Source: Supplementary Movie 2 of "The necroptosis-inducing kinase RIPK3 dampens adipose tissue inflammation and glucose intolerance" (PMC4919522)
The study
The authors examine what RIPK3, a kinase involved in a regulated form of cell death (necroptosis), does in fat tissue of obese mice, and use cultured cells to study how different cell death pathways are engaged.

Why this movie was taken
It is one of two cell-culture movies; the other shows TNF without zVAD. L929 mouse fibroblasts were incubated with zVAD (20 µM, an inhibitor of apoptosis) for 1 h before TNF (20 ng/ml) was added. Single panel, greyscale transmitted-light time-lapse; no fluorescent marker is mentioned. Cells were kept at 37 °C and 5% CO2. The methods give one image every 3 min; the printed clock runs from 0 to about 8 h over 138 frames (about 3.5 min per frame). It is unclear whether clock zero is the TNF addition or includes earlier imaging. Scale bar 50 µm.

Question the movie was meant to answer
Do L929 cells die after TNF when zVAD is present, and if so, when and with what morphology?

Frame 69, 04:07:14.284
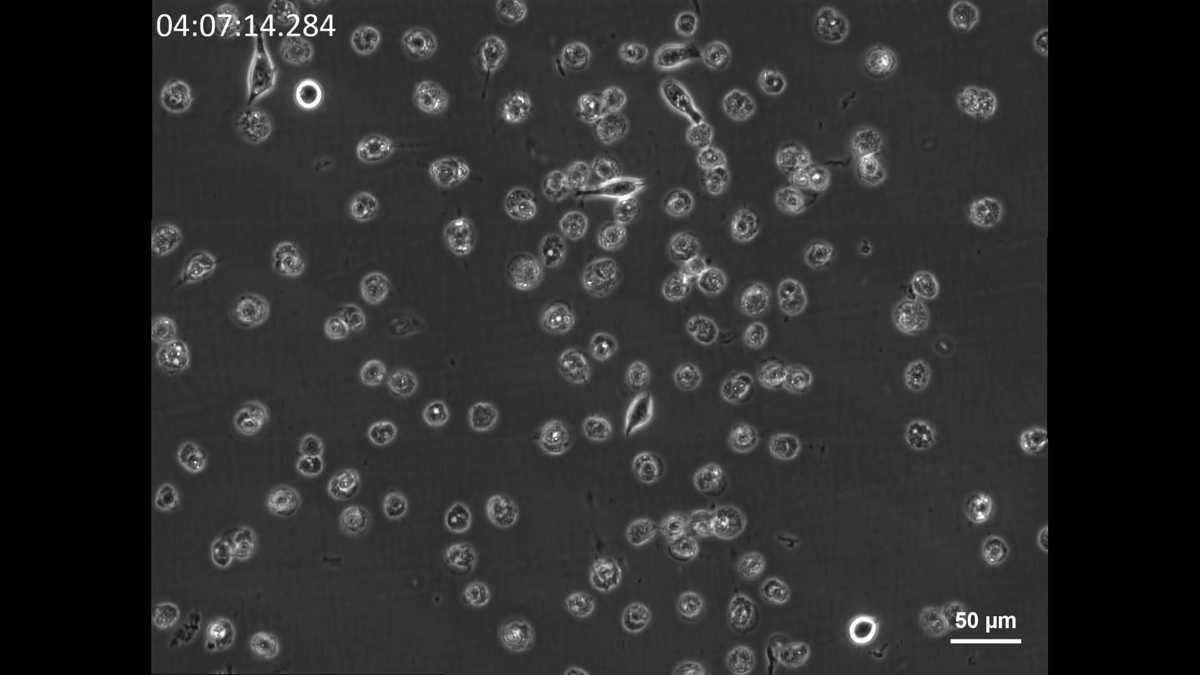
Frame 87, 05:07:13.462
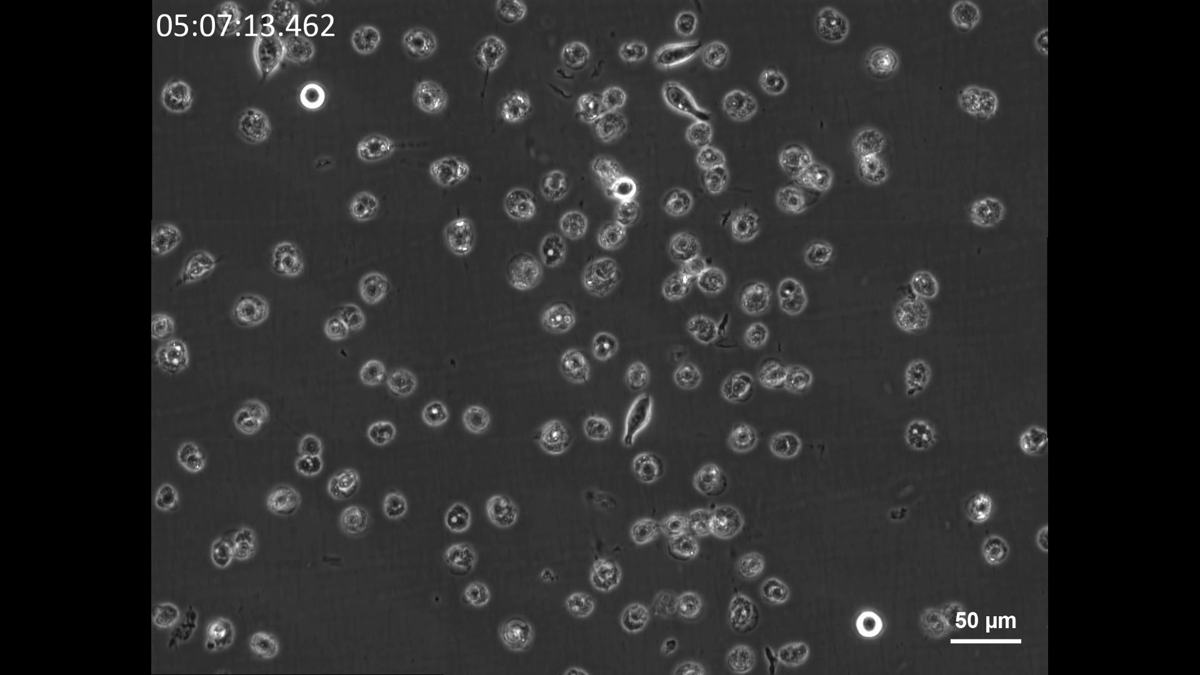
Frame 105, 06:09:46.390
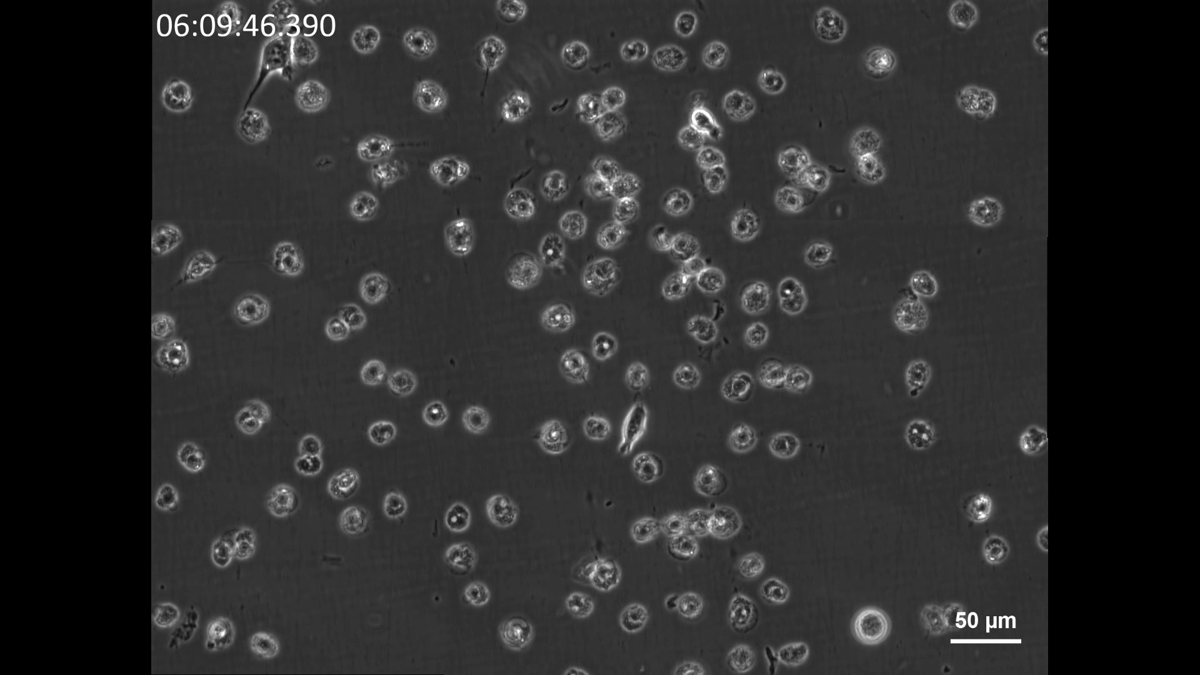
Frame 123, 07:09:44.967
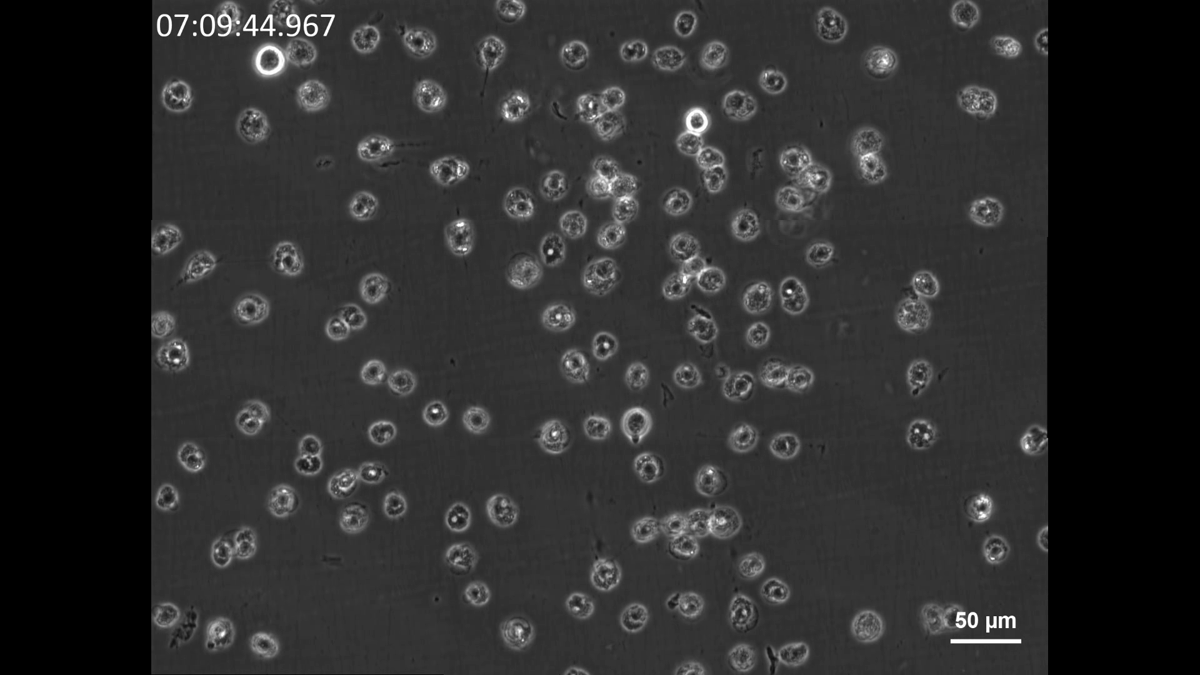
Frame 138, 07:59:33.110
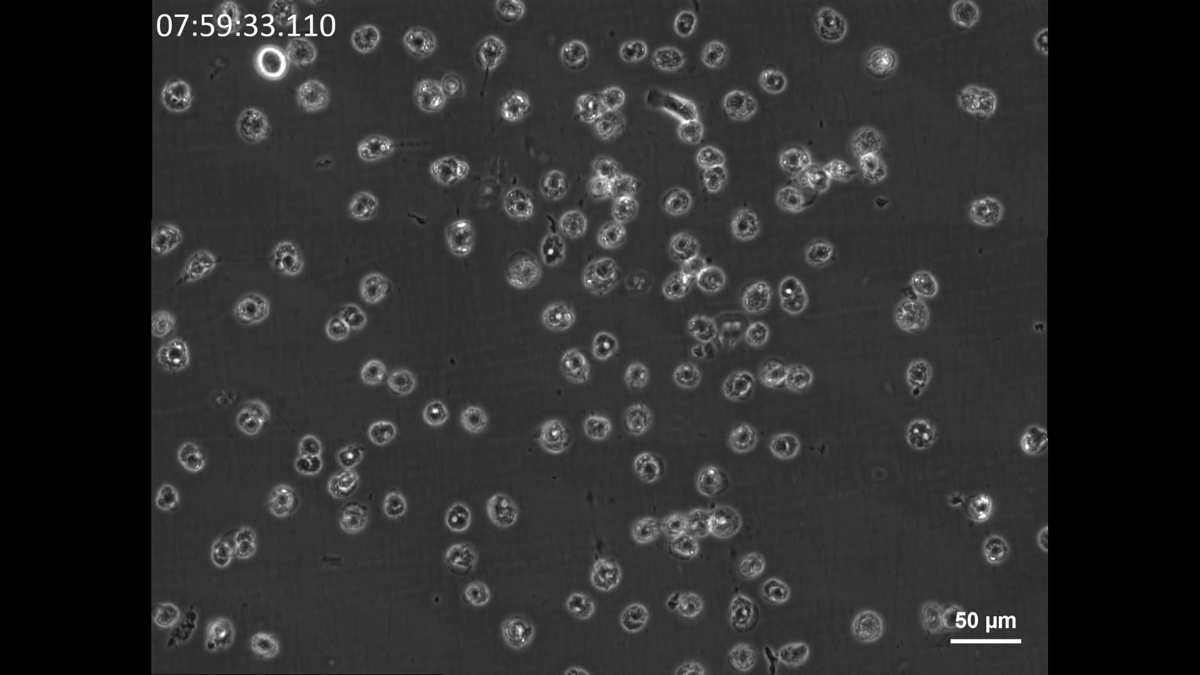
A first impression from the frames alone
A late survivor attempts division at about 7.5 h, then its two halves merge without lysing. Seen: the spindle becomes a bright sphere by about 7 h, is clearly two-lobed in frames 130 and 134, and is one large refractile body in frame 138. It never takes the pale ringed form that precedes lysis. Inference: this is probably mitosis with furrow regression after hours in TNF plus zVAD. If so, failed cytokinesis is separable from terminal swelling and would leave a binucleate survivor. Known biology: daughters stay connected by a bridge until abscission, and furrows regress when cortical actomyosin is weak. Possible causes are sublethal death signalling, blocked caspases or poor adhesion. Stacked daughters could look similar, and the movie ends before re-splitting or lysis could be seen.

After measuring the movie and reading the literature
Newly divided cells merge again before bursting
A mouse fibroblast that survived almost eight hours of a death-inducing treatment pinched into two and then became one body again as the movie ended; seven of eleven other newly divided pairs that died in two movies also merged in outline, 3 to 14 minutes before bursting, so the merger may be an early step of death, although this cell was still brighter than those and its fate was not filmed.

No test here settles cause or the target's fate: there is no untreated or MLKL-blocked movie, no membrane or DNA marker, and the movie stops one frame after the smooth merged outline.

The event itself is real. The last attached spindle of the upper-left group, present from frame 1, rounds at about 7:00, furrows at about 7:26 into equal lobes, stays two-lobed through frame 135 and becomes one body in 137-138. Its axes return from 44x23 to 33x30 px. Frames are not repeated and nearby ghosts do not move. The sequence resembles a division in the TNF-alone movie that ended in two spread cells, so mitosis with furrow regression is the natural reading.

The first reader took this as a survivor's failed division, separate from terminal swelling. The other divisions make that doubtful. Four earlier pairs in this movie and three with TNF alone merged in outline, and 7 of 7 turned into ghosts 1-4 frames later. Four TNF-alone pairs still alive when last seen had not merged, two of them followed only briefly. I infer that lytic swelling, with falling cortical tension, pushes open a bridge not yet cut. Volume index rises in the measured mergers and not in the living pairs.

Three results limit this. First, merger is common but not obligatory: of 11 newly divided pairs that died, 7 merged and 4 died as two. Second, the target differs from the precedents. Their halos had fallen to 0.52-0.85 of baseline at the first merged frame and kept falling; the target's is 0.92 and flat. A cell that stayed bright for about 37 frames before lysing shows brightness is not escape, but survivor regression remains about 30% likely. Third, some ghosts show a cleft again, so a shared outline is not proof of shared cytoplasm.

The paper cites the movies only for necroptotic morphology; Supplementary Fig. 7 and its legend show stills and viability. The nearest paper opened links caspase-8/RIPK1 and zVAD to chromosome errors in mitosis, and another links cortical tension to furrow mechanics. Furrow regression is already known; what is left as new is its timing just before lysis. Longer imaging with DNA, membrane and permeability markers, with and without MLKL or RIPK3, beside untreated cells, would decide it.

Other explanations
1. Failed cytokinesis in a survivor, giving a binucleate cell (first reader). For: target halo 0.92 and flat, unlike all six measured precedents. Against: 0 of 7 mergers with known outcome survived; only one frame was left; brightness is not survival, since the cell at (859,632) stayed a bright sphere from about f67 to f104 and then lysed. About 30%.
2. Separate daughters pressed or stacked into one outline. For: no z-stack; clefts return in the ghosts of A, D and (381,305). Against for the target: the notch fills step by step and the final body is round and as large as the mother. About 5% for the target; more likely for D.
3. Not mitosis but lobulation of a rounded cell. For: no chromatin marker. Against: round phase, equal lobes and blebs as in pair (787,463), which re-spread into two. About 5%, overlapping the others.
4. zVAD alone weakens cytokinesis. Against as sole cause: 3 mergers without zVAD. Contribution untested: 5 of 6 furrowings found in the main movie regressed (target included), against 3 of about 11 in TNF alone; counts are small, detection in the crowded movie is incomplete, and death is faster with zVAD.
5. Image artefact: not supported.

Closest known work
Nearest: PMC6375735 (opened by passages). RIPK1/caspase-8 complexes form in mitosis; caspase inhibition by zVAD or QVD gives chromosome alignment and anaphase defects, independent of MLKL. Same: zVAD and death machinery affect mitosis. Differs: chromosomes, not furrow reopening; mitotic cells stayed viable. Left as new: re-merging of divided sisters shortly before lysis.
PMC5085711 (opened by passages): L929 with TNF/zVAD swell and mostly die within 3 h; nothing on dividing pairs in the passages read.
PMC8654997 (opened by passages): cortical tension opposes the contractile ring and unequal tension causes oscillation; no death.
PMC6994697 (opened by passages): label-free lytic death with swelling and rupture; no merged sisters in the passages read.
PMC4891019 (abstract only): abscission failure and cytokinesis regression after chrysotile, giving multinucleate cells. Regression itself is therefore known.
Ten searches gave no report of sisters re-merging as a prelude to necroptotic lysis; titles and abstracts only.

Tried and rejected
My first draft called the target the eighth example and omitted three TNF-alone pairs that died unmerged; both are corrected. Two-lobe detectors gave many false hits, so pairs were confirmed by eye, not blinded. Pairs (796,285), (438,389), (327,390) and (738,68) were left out because sisterhood could not be followed. Low-threshold outlines joined neighbours and were replaced. The halo of (381,305) had no usable baseline (spread sisters) and is not counted. A census for merged cells that survived found none, but is incomplete in crowded areas. A difference in rate between movies is not claimed.

